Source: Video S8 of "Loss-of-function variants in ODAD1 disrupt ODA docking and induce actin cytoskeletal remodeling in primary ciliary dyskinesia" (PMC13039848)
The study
The authors study people with primary ciliary dyskinesia (PCD), an inherited disorder of motile cilia, who carry variants in ODAD1. This gene encodes a part of the complex that docks outer dynein arms, the motors of ciliary beating, onto the cilium. They use fresh nasal cells, air-liquid interface cultures and organoids.

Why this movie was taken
It is one of a set of high-speed recordings of freshly collected nasal cells, one from a healthy control and the others from patients. PCD-8 is a male patient with two different ODAD1 variants, c.-41-2A>C and c.705_706insGCAG. Cells were brushed from the nose, suspended in M199 medium and filmed within 3 h at 37 °C by differential interference contrast, 60× objective, 255 frames per second. There is no fluorescent marker; the image is grey transmitted light, in one narrow panel. Samples may contain mucus and debris. Scale bar 10 µm. No clock is printed, and whether the file keeps every recorded frame is not stated.

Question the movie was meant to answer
Do the cilia on this patient's nasal cells move, and if so, how, and how fast?

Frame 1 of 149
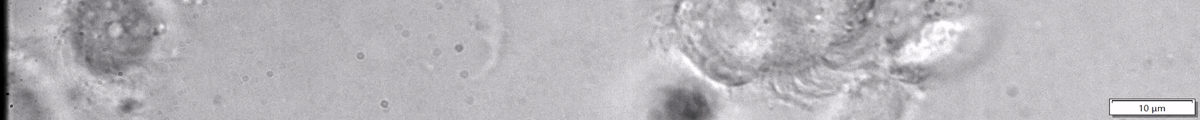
Multiciliated cells line the nose, and each carries a couple of hundred motile cilia on its apical surface that sweep mucus along. Inside each cilium, dynein motors slide nine doublet microtubules past one another around a central pair. Outer dynein arms supply most of the power and set the beat frequency, while inner arms mainly shape the bend. The outer arms need a docking complex containing ODAD1 to attach along the doublets. In this patient, the four-base insertion should shift the reading frame, and the other variant lies at a splice acceptor and probably disturbs splicing, so how much working ODAD1 remains is the open question. Healthy nasal cilia at 37 °C typically beat at about 10 to 15 Hz, roughly 17 to 25 frames per cycle at 255 frames per second. Loss of outer arms generally leaves cilia still or weakly twitching.

Here the brushed cells lie as a clump of rounded, granular cells, with a separate cell off to one side. Fine, curved, roughly parallel strands fringe the clump's lower margin and are probably cilia, so ciliary assembly does not seem to have failed; some could be membrane folds or mucus. The strongly refractile patch beside them is harder to identify. One frame cannot separate a paused cilium from a beating one.

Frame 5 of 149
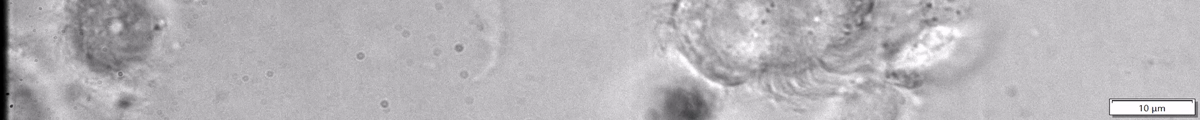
Mechanical force is already acting at two places, so this sample is not wholly inert. On one flank of the clump, the refractile patch and the small dark granules beside it slide about 0.7 µm toward the fringed margin, in the same direction through all five frames, while the rest of the clump shifts only about 0.2 µm. If every recorded frame was kept, this takes about 16 ms, or roughly 45 µm/s, which suggests ciliary force, perhaps from cilia within the patch or hidden beside it, pulling a refractile cell edge or mucus. The separate cell moves about 0.4 µm the opposite way, away from the fringe side, so drift of the whole preparation explains neither. Local fluid currents remain possible at both sites.

The fringe keeps its curved, parallel arrangement and shows only slight changes in strand shape, with no clear sweep. The interval covers only about a quarter of a healthy 15 Hz cycle, so neither beat frequency nor stillness of the fringe can be judged. A reversal of the patch would favour beating.

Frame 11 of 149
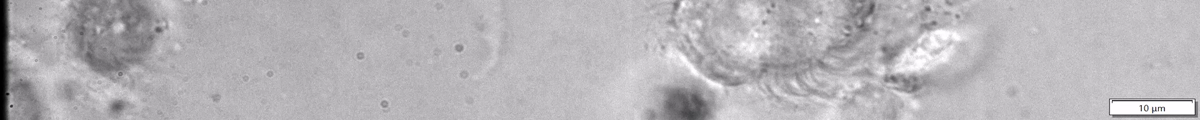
The moving flank of the clump now reverses, as expected if beating cilia drive it. The refractile patch and its dark tip keep sliding toward the fringed margin until about frame 9, then both move back by about 0.3 µm by frame 11. A soft cell edge or mucus worked by cilia fits this turn better than steady drift, though one reversal does not establish a beat.

The fringe strands change at the same moment. Around frames 8 to 10 they straighten and one shaft hangs upright across its neighbours, then by frame 11 they curve together again. This is the first hint that they are cilia that release and re-bend, and that they and the patch are linked.

A second site also moves: a dark body beside the separate cell shifts about 1 µm away from the clump by frame 9 (about 16 ms if none were dropped) and then starts back, while that cell itself wobbles by a few tenths of a micrometre. Local ciliary force at both sites is plausible. Many small dark rings in the open field never move, but they may be dirt in the optics and so say nothing about currents.

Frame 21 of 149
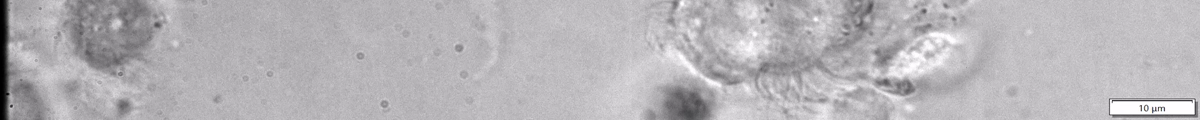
The fringe strands go through a slow curl and then a clear release. They lie in long nested arcs from about frame 13 to 18, then from frame 19 to 21 hang loose and spread, some nearly straight, with their bases still on the clump's margin. The previous loosening came about 12 frames earlier, so these strands are probably beating cilia, though drag from a neighbour is not excluded. The refractile flank eases about 0.2 µm away from the fringe while the strands are curled and slides about 0.9 µm back toward it, with its dark tip, as they loosen. Cilia and flank therefore seem mechanically linked.

The separate cell is now being rocked. Its inner granules and lower border shift together toward the fringe side by about 0.9 µm until frame 15, then return past their starting level by frame 21. The dark body beside it also reverses, swinging back toward the clump by about 0.9 µm. Such back-and-forth motion in about 40 ms (if no frames were dropped) suits local ciliary beating better than steady flow. The cell's own cilia or hidden neighbours could be responsible, and one excursion cannot set a frequency. One speck near that cell wobbles too, suggesting moving fluid.

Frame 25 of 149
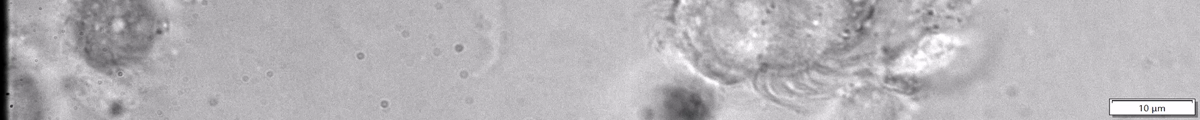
The fringe strands now behave clearly like beating cilia. Their bases stay fixed on the clump's margin while their shafts bend together toward the refractile patch, changing from a loose, hanging spread into nested, strongly curved arcs. Most of this happens from frame 21 to 24, about 12 ms if no frames were dropped, and then slows. This coordinated bending makes membrane folds unlikely and points to active dynein. Some motor function therefore survives here, perhaps through outer arms docked by residual ODAD1, or through inner arms alone; the movie cannot tell which.

The refractile patch and its dark tip move about 0.7 to 0.8 µm away from the fringe at the same time, so the cilia may be pushing them. The reverse, the patch towing ciliary tips, is less likely but possible.

Beside the separate cell, the dark body swings out again by nearly 1 µm and halts by frame 24, as expected of repeated ciliary strokes. More cycles of the fringe are needed to establish its beat frequency and stroke completeness.

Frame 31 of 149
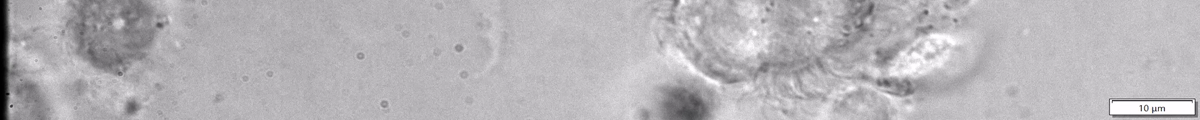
The fringe cilia come out of the bend, repeating the earlier release. Their nested arcs hold until about frame 28, then lose their tight curl by frame 31 into shorter-looking, looser strands against the clump's margin. Compared with the quick bend, this hold and slow release (about 24 ms if no frames were dropped) could be a normal pause and recovery phase or a stiff, incomplete stroke. Some shafts may also be tilting out of focus. Loose phases now stand near frames 9, 21 and 31, only 10 to 12 frames apart, which is faster than a healthy beat if every frame was kept.

As the arcs loosen, the refractile patch and its dark tip slide back toward the fringe by roughly 0.7 to 1 µm, mostly after frame 27, so patch and cilia are probably mechanically coupled.

Beside the separate cell, the dark body swings about 1.7 µm toward the clump. Small specks nearby drift the same way, so moving fluid carries at least part of this motion. Faint hairs at that cell's edge are possibly its own cilia.

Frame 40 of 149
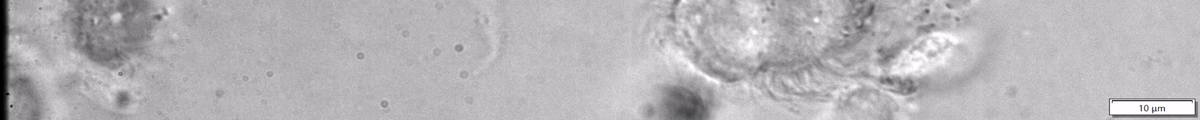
The fringe cilia complete their recovery and bend again, so this is a repeating beat. The strands are loosest around frames 31 to 33, much as at frame 21, then curl together toward the refractile patch by frames 35 to 37 and stay mostly curved to frame 40. Loose phases near frames 9, 21 and 32 put one cycle at about 11 to 12 frames, or about 22 Hz if none were dropped. That exceeds the usual healthy range, so the file may hold only some of the recorded frames. Either way, enough dynein works here to drive coordinated bending. How full each stroke is remains unclear, because tips leave focus.

The patch and its dark tip swing about 0.6 µm away from the fringe between frames 31 and 33, as the cilia begin to re-bend, then creep back slowly, which again supports a mechanical link.

The separate cell shifts slightly away from the fringe side, partly returns by frame 37, then rises about 0.7 µm. A thin curved strand appears beside its lower edge from frame 33, probably a cilium. The dark body moves over 1 µm away from the clump and toward that cell, fastest after frame 37.

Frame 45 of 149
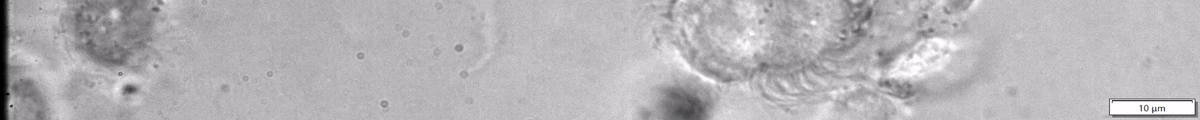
The fringe cilia loosen briefly and only partly, then bend again. Around frames 41 to 42 their arcs shorten and the shafts near the refractile patch straighten, and by frames 43 to 45 long nested arcs have re-formed with their bases fixed. This comes about 9 frames after the previous loose phase, so the beat continues, but this recovery is much smaller than those near frames 21 and 32. Such variation could reflect uneven dynein activity, resistance from the neighbouring patch or mucus, or strokes that pass partly out of the focal plane; the movie cannot separate these.

The patch and its dark tip dip about 0.2 to 0.3 µm toward the fringe at frame 41 and ease back, in step with the cilia. The patch's edge and adjoining granules then sink about 0.5 µm, so it is probably soft and also deformed by other forces.

Beside the separate cell, the dark body swings about 1.5 µm toward the clump and that cell, mainly in frames 41 to 43, then halts. The cell itself shifts about 0.6 µm the same way, away from the fringe side. A free speck about 12 µm away makes a similar move, supporting pulsed fluid flow. Fine hairs radiating from the cell's clump-facing edge are probably cilia and a possible source.

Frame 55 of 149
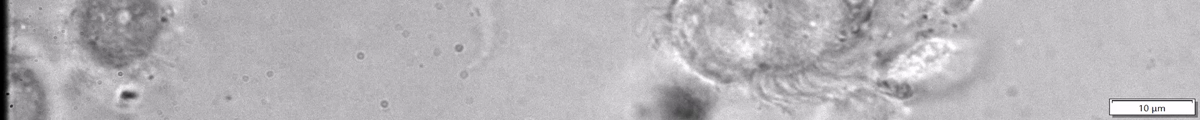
The fringe cilia release again. Their nested arcs persist until about frame 48, break up around frames 49 to 50 into shorter-looking, spread strands with bases still on the margin, and start to curve together again by frame 55. This loose phase follows the partial one near frame 41 by about 9 to 10 frames and the full one near frame 32 by about 18, so the cycle remains close to 10 frames, literally above the healthy range. The refractile patch's dark tip dips about 0.4 µm toward the fringe as the arcs loosen, greatest at frames 51 to 52, then eases back, so the two still move together.

The separate cell is pushed harder: after frame 52 it shifts about 1 µm toward the clump and the fringe side, and its granules rearrange as if it is also rolling. The dark body and the distant free speck move the same way toward the fringe side, by roughly 1 and 1.5 µm, so a shared fluid pulse is likely. A speck on the cell's other side moves oppositely, hinting at local circulation, probably cilia-driven.

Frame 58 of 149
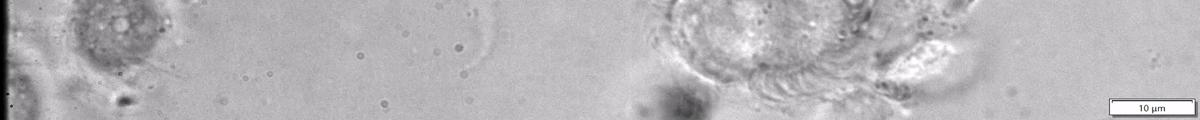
The fringe cilia complete another bend. Their loose strands curl toward the refractile patch from about frame 55 and form nested arcs by frames 57 to 58, with bases fixed on the clump's margin. The bend itself takes only two or three frames, faster than the release before it, as is usual when a power stroke and a recovery differ in speed. This bend follows the partial re-bend at frames 43 to 45 by about 12 frames, so successive cycles have lasted roughly 9 to 12 frames, literally over 20 Hz. Whether the stroke shape is normal remains unclear. The patch moves only a few tenths of a micrometre in these frames.

The separate cell's granules move another 0.9 µm or so toward the fringe side, slowing by frame 58. The dark body and free speck share that direction, drift slightly away from the clump, and stop by about frame 57, as expected when a cilia-driven fluid pulse fades. The neighbouring cell at the field edge also retreats by about 0.6 µm.

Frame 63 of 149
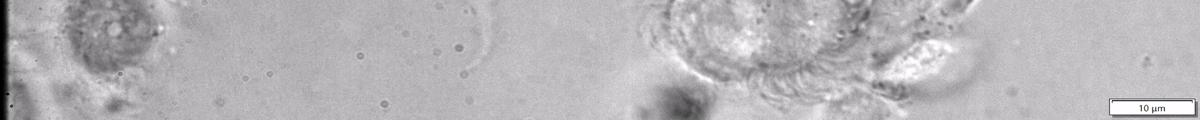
The fringe cilia enter another hold: their shafts stay in nested arcs toward the refractile patch with only slight changes in spacing, and no full release appears. This bend has lasted about six frames, roughly 24 ms if none were dropped, similar to the curled phases of most earlier cycles. Meanwhile the patch and its dark tip creep about 0.3 to 0.4 µm toward the fringe, as they did ahead of earlier releases.

Around the separate cell, a new push begins after a brief pause. From about frame 61, its granules, the dark body and the more distant free speck all shift away from the clump, by about 0.4 to 0.9 µm. The cell and dark body also move toward the fringe side, and the field-edge cell retreats further. This shared timing fits another fluid pulse. It comes while the fringe is held bent, so other cilia probably drive it. The fine hairs on the cell's clump-facing edge fade from frame 60, perhaps by swinging out of focus as they beat.

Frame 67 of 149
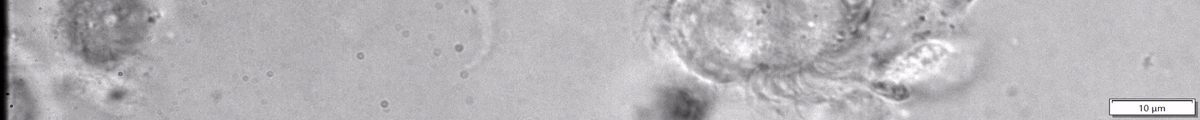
The force around the separate cell now reverses. The cell's granules and lower border rise about 1 µm away from the fringe side, fastest between frames 64 and 65. The dark body climbs about 1.2 µm toward the cell, and the more distant free speck follows by about 0.8 µm, all within roughly 16 ms if no frames were dropped. At this tiny scale viscosity stops fluid coasting or rebounding, so a shared reversal probably means the driving cilia changed stroke direction, although elastic recoil of mucus or cell tethers could contribute. Such back-and-forth flow shows motility, but not efficient clearance. A dark crease sharpens inside the cell's lower border, perhaps because the cell is rolling as well as shifting.

The fringe cilia release over the same frames. Their arcs break up at about frame 64, and at frames 65 to 67 one shaft hangs nearly straight below its neighbours while the rest look looser and more evenly spread. This comes about 15 frames after the loose phase near frame 50, a slower cycle than before, and the recovery looks only partial. The refractile patch scarcely moves.

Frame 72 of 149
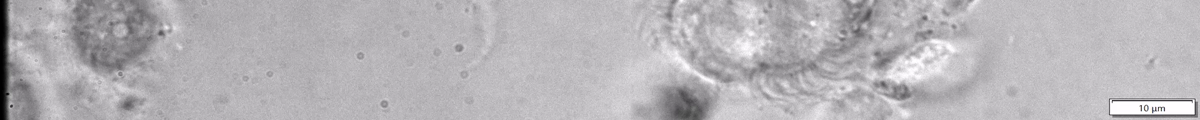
The separate cell is driven back toward the fringe side, so the upward stroke was only half of another cycle. It edges up about 0.3 µm until frame 69, then its granules drop about 1.5 µm and shift about 1 µm toward the clump, fastest between frames 70 and 71. The dark body moves toward the clump first, by about 1.2 µm, and descends only after frame 69. Because it leads rather than copies the cell, cilia or fluid probably act on the two separately; simple towing fits less well. A similar push toward the clump and fringe side began after frame 52, about 18 frames earlier (14 Hz if none were dropped), but a differently directed push intervened, so this is not a clean beat frequency.

The fringe cilia loosened only partly: their nested arcs are distinct again by about frames 69 to 70 and persist. This could be an incomplete recovery followed by re-bending, or a return to focus. The refractile patch stays nearly still.

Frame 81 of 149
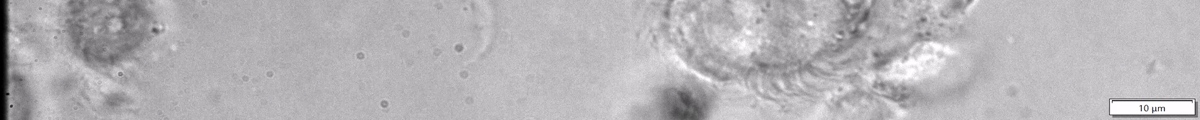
The separate cell goes through another down-and-up cycle, now with a clearly faster reverse stroke. Its granules and the speck at its clump-facing edge sink together by roughly 0.6 to 1 µm until frame 78, then rise about 1.3 µm and move about 1 µm away from the clump, mostly between frames 79 and 81 (about 8 ms if no frames were dropped). The shared motion means the whole cell is being pushed. Fine oblique strands beneath its lower border stand out around frames 77 to 79 and blur by frame 81, so they are probably cilia and a possible motor. The dark body drifts about 1 µm away from the clump and rises only late.

The fringe cilia loosen around frames 76 to 79, with one shaft again hanging straight, then re-bend into nested arcs by frame 81. This loose phase comes about 12 frames after the one near frame 66, so the cycle is back near 11 to 12 frames. The refractile patch and its dark tip dip about 0.3 to 0.4 µm toward the fringe as the cilia loosen and ease back as they re-bend, keeping the link between them.

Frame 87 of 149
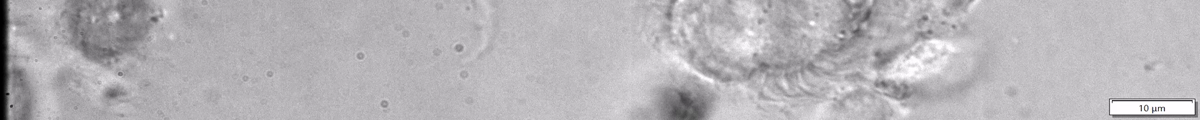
The separate cell finishes its upward stroke. Its granules rise another 1 µm or so, mostly by frame 83, then slow and stop by frame 86, and a drift away from the clump turns slightly back. So the rise seen at frame 81 was only part of the stroke. Its clump-facing edge climbs about 1.5 µm but the crease inside its lower border only about 0.9 µm, so the cell probably rolls as well as shifts. A free speck just beyond that edge rises about 1.5 µm with the same slowing, and the dark body about 0.9 µm, as expected if cilia-driven fluid carries all three. The previous rise ended near frame 69, about 17 frames earlier (15 Hz if none were dropped). That is near the healthy range, though this is one interval of transmitted motion, not a direct ciliary count.

Most fringe cilia hold their nested arcs, with no full release. The shafts farthest from the patch look shorter and flatter from about frame 85, which may be the start of a partial recovery or a tilt out of focus.

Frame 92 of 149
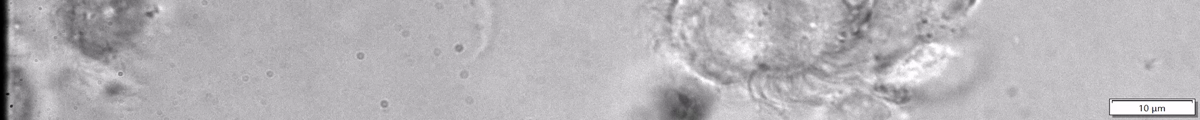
The separate cell starts another cycle, again with a slow down-stroke and a fast return. Its granules sink toward the fringe side by about 0.4 µm through frame 90 (its clump-facing speck by about 0.6 µm), then rise roughly 0.8 to 1.2 µm and retreat from the clump by frame 92, fastest between frames 90 and 91. The dark body reverses at the same moment but shifts slightly toward the clump, so flow there probably circulates.

The fringe cilia pass through a partial recovery: the shafts farthest from the patch stay short until about frame 88, and faint strands hang below them, then long nested arcs re-form by frames 91 to 92. This bend comes about 11 frames after the one completed near frame 81, in line with earlier cycles. Taken literally, that is about 23 Hz, above the healthy range and unexpected in a cell short of outer arms, so the file may not hold every recorded frame. The timing is less secure than the motility itself. The refractile patch barely moves.

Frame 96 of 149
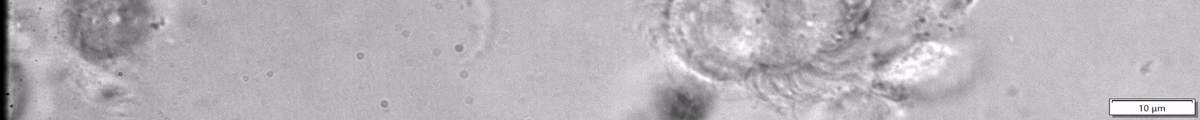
The separate cell is pushed down toward the fringe side and toward the clump again, almost as soon as its upward return ends. Its bright granule moves about 0.6 µm in each of those directions, while the speck at its clump-facing edge sinks about 1.3 µm and its lower border shows almost no net sideways shift, so the cell is probably rolling as well as shifting. The fastest step falls between frames 93 and 94, followed by a brief stall and a further push. This weakens my description of slow down-strokes and fast returns.

The last two descents start only about five frames apart, implausibly fast for one ciliary beat, so several out-of-phase groups of cilia, or dropped frames, probably shape this motion. The dark body drifts about 0.5 µm away from the clump after frame 93, opposite to the cell's sideways shift, which fits circulating flow.

The fringe cilia hold their nested arcs to frame 94, then begin another release: at frames 95 to 96 the shafts spread and straighten, and faint strands hang below them. The refractile patch's dark tip edges about 0.2 µm toward the fringe as they do.

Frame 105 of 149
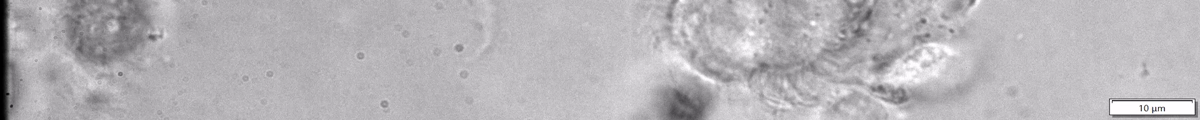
The fringe cilia complete one more bend and start another release, so their motility continues. After the loose phase near frame 96 their shafts curl into long nested arcs by frames 98 to 99, hold them to about frame 103, then break up into shorter, spread strands by frame 105. Bends completed near frames 69 to 70, 81, 91 to 92 and now 98 to 99 are about 7 to 12 frames apart, so the cycle is short but uneven. Literally this is above 20 Hz, unusually fast for nasal cilia; a file keeping every second frame would roughly halve it, but this is unverified. The refractile patch and its dark tip swing about 0.4 µm away from the fringe as it curls and about 0.5 µm back as it loosens, so the link persists.

The separate cell completes its descent without a return. Its bright granule sinks about 0.7 µm by frame 99 and then nearly stops, while its clump-facing speck slows but descends about 1.5 µm, so the cell is probably still rolling. The dark body drifts some 1.4 µm away from the clump, then halts near frame 103. The field-edge cell retreats, returns and retreats again, suggesting that separate local forces act there.

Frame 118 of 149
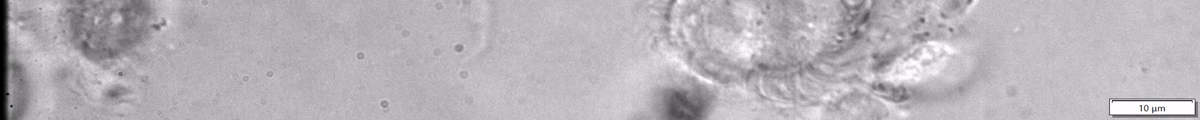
The fringe cilia go through another full release and bend. They hang loosest at frames 106 to 107, with some shafts nearly straight and crossing, form nested arcs by frame 109, stay mostly bent through frame 116 and look looser again by frame 118. This release is as large as those near frames 21 and 32, about 11 frames after the loose phase near frame 96, and the bend follows the last one by about 10, so the roughly 11-frame rhythm continues. As these cilia release and re-bend, the refractile patch dips about 0.3 to 0.5 µm toward them, then retreats by about 0.8 to 1 µm with its dark tip, a strong sign of coupling.

The clump also has fine curved hairs on its flank facing the separate cell, clearest near frames 107 and 114. These are probably more cilia, whose changing visibility suggests motion or focus shifts.

The separate cell stays nearly level, then its granules rise about 0.7 µm between frames 116 and 118. The dark body and a blurred spot closer to the field-edge cell move toward the clump, ease back by frame 114 and advance again, consistent with shared pulses of ciliary flow.

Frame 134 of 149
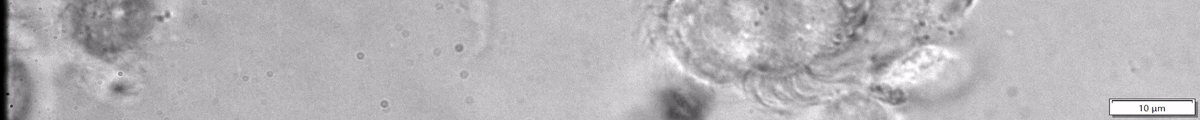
Ciliary flow around the separate cell goes through another full back-and-forth pulse. The dark body moves about 1.8 µm away from the clump until about frame 126, then returns by about 2 µm by frame 134, while the blurred spot and the field-edge cell follow the same reversal with smaller shifts. Because objects several micrometres apart turn together, oscillating fluid is the likely carrier, although mucus linking them could do the same. The last such turning point was near frame 114, about 12 frames earlier, close to the fringe's recent rhythm but not proof of a shared beat.

The separate cell responds differently: it dips slightly by frame 121, then its clump-facing speck rises about 1.3 µm by frame 134, mostly late, with a shift toward the clump. Its own cilia or attachments probably add to the flow.

The fringe cilia are loose until about frame 120, form nested arcs by frames 121 to 123, hang looser at frames 126 to 128, and are curled again by about frame 131, so bending continues. The refractile patch dips only about 0.2 to 0.3 µm, but near frames 120 and 129, close to when the cilia are loosest, so it still follows them weakly.

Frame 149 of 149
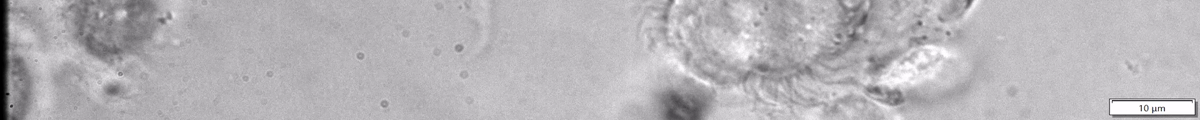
The fringe cilia are still beating when the recording ends, which answers the basic question: this patient's cells retain motility. The shafts release their nested arcs by about frame 137 into loose, spread strands, curl again by frames 141 to 144, and look looser once more at frame 149. These loose phases follow that of frame 126 by about 11 and then 12 frames, so the 11-frame rhythm is common though not strict. Literally this is about 22 Hz. The study's healthy nasal recording needs about 40 frames per cycle, and a patient beating nearly four times faster than a control is implausible, so this file probably skips frames and the true rate is lower.

Near the separate cell, the dark body and the field-edge cell edge toward the clump until about frame 137, retreat about 1.1 to 1.7 µm by frames 141 to 144, then partly return together. This pulse took 15 to 18 frames, against about 12 before, weakening the match with the fringe's rhythm. Other cilia probably drive it. The separate cell shifts only about half a micrometre.

Motility does not show normal docking: residual ODAD1, or inner arms alone, could support it, and clearance was not tested.

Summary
Motile cilia bend when dynein arms slide their doublet microtubules. Outer arms, attached through an ODAD1-containing dock, normally supply most of the power. This patient's fringe cilia repeatedly swing from loose, spread strands into nested arcs while their bases stay on the clump's margin. They are loosest around frames 9, 21, 32, 41, 50, 66, 78, 96, 107, 120, 128 and 138, with a weaker phase near 85 to 92, and curl in between. The fastest bend, at frames 21–24, takes about three frames. Full releases (21, 32, 107) alternate with partial ones (41, 66, 96). At 255 frames per second, with none dropped, the movie would last 0.58 s.

Meanwhile the separate cell rocks by 1 to 2 µm and probably rolls, while the dark body and free specks beside it swing back and forth. Cilia on this cell or its neighbours probably drive the oscillating fluid. The refractile patch creeps about 3 µm toward the fringe in all, most of it before frame 31, with smaller swings in step with the cilia.

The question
The movie answers this partly. It clearly shows that the cilia move: frames 21–24 show a bend, 28–32 a release, and later cycles repeat through frame 149. The manner is a coordinated, reversing beat whose excursion varies from cycle to cycle. Stroke completeness is unclear because tips leave focus.

Speed is not settled. Cycles average about 11 frames (range about 8 to 16), literally about 23 Hz. The study's healthy nasal control takes about 40 frames per cycle, or about 6 Hz at 255 frames per second, and its healthy air-liquid culture about 28, or 9 Hz. Published ODAD1 patients with residual beating were slower than controls: 6.1 against 15.6 Hz [PMC8835943] and 0.8 against 12 Hz [PMC10651219]. A literal 23 Hz is therefore implausible, and this file probably holds only some recorded frames; every second frame would give about 12 Hz, every fourth about 6 Hz.

Motility does not prove normal docking. Residual or partly working ODAD1 is plausible but not shown. The splice variant lies before the coding sequence only in the shorter transcript. A longer form adds 37 amino acids from that region [PMC8835943], where by numbering it is probably c.71-2A>C, found in a patient with slow but coordinated beating [PMC10651219].

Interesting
1. The fringe cilia keep a rhythm near 11 frames but recover fully in only some cycles. Dynein switching may be uneven, neighbouring material may resist recovery, or strokes may leave the focal plane. I am fairly sure of the rhythm in frames and unsure of the cause of the variation. Verified-rate recordings of isolated, side-on cilia, compared with controls and after mucus removal, would test this.

2. Fluid near the separate cell pulses back and forth, and cell and particles sometimes move in different directions (frames 69–72, 92–96). Several out-of-phase ciliary groups could produce this, with little net transport. I am fairly sure of the oscillation, less of its source. Tracer beads over intact air-liquid interface cultures would measure net flow and coordination.

3. The refractile patch slides toward the fringe as the cilia loosen and away as they curl, through most of the movie and most strongly at frames 19–33 and 105–112. It may be mucus or a soft cell edge that the cilia push on each stroke. I am fairly sure of the link, unsure what the patch is. Mucin and membrane labels, then mucolytic treatment, could identify it.

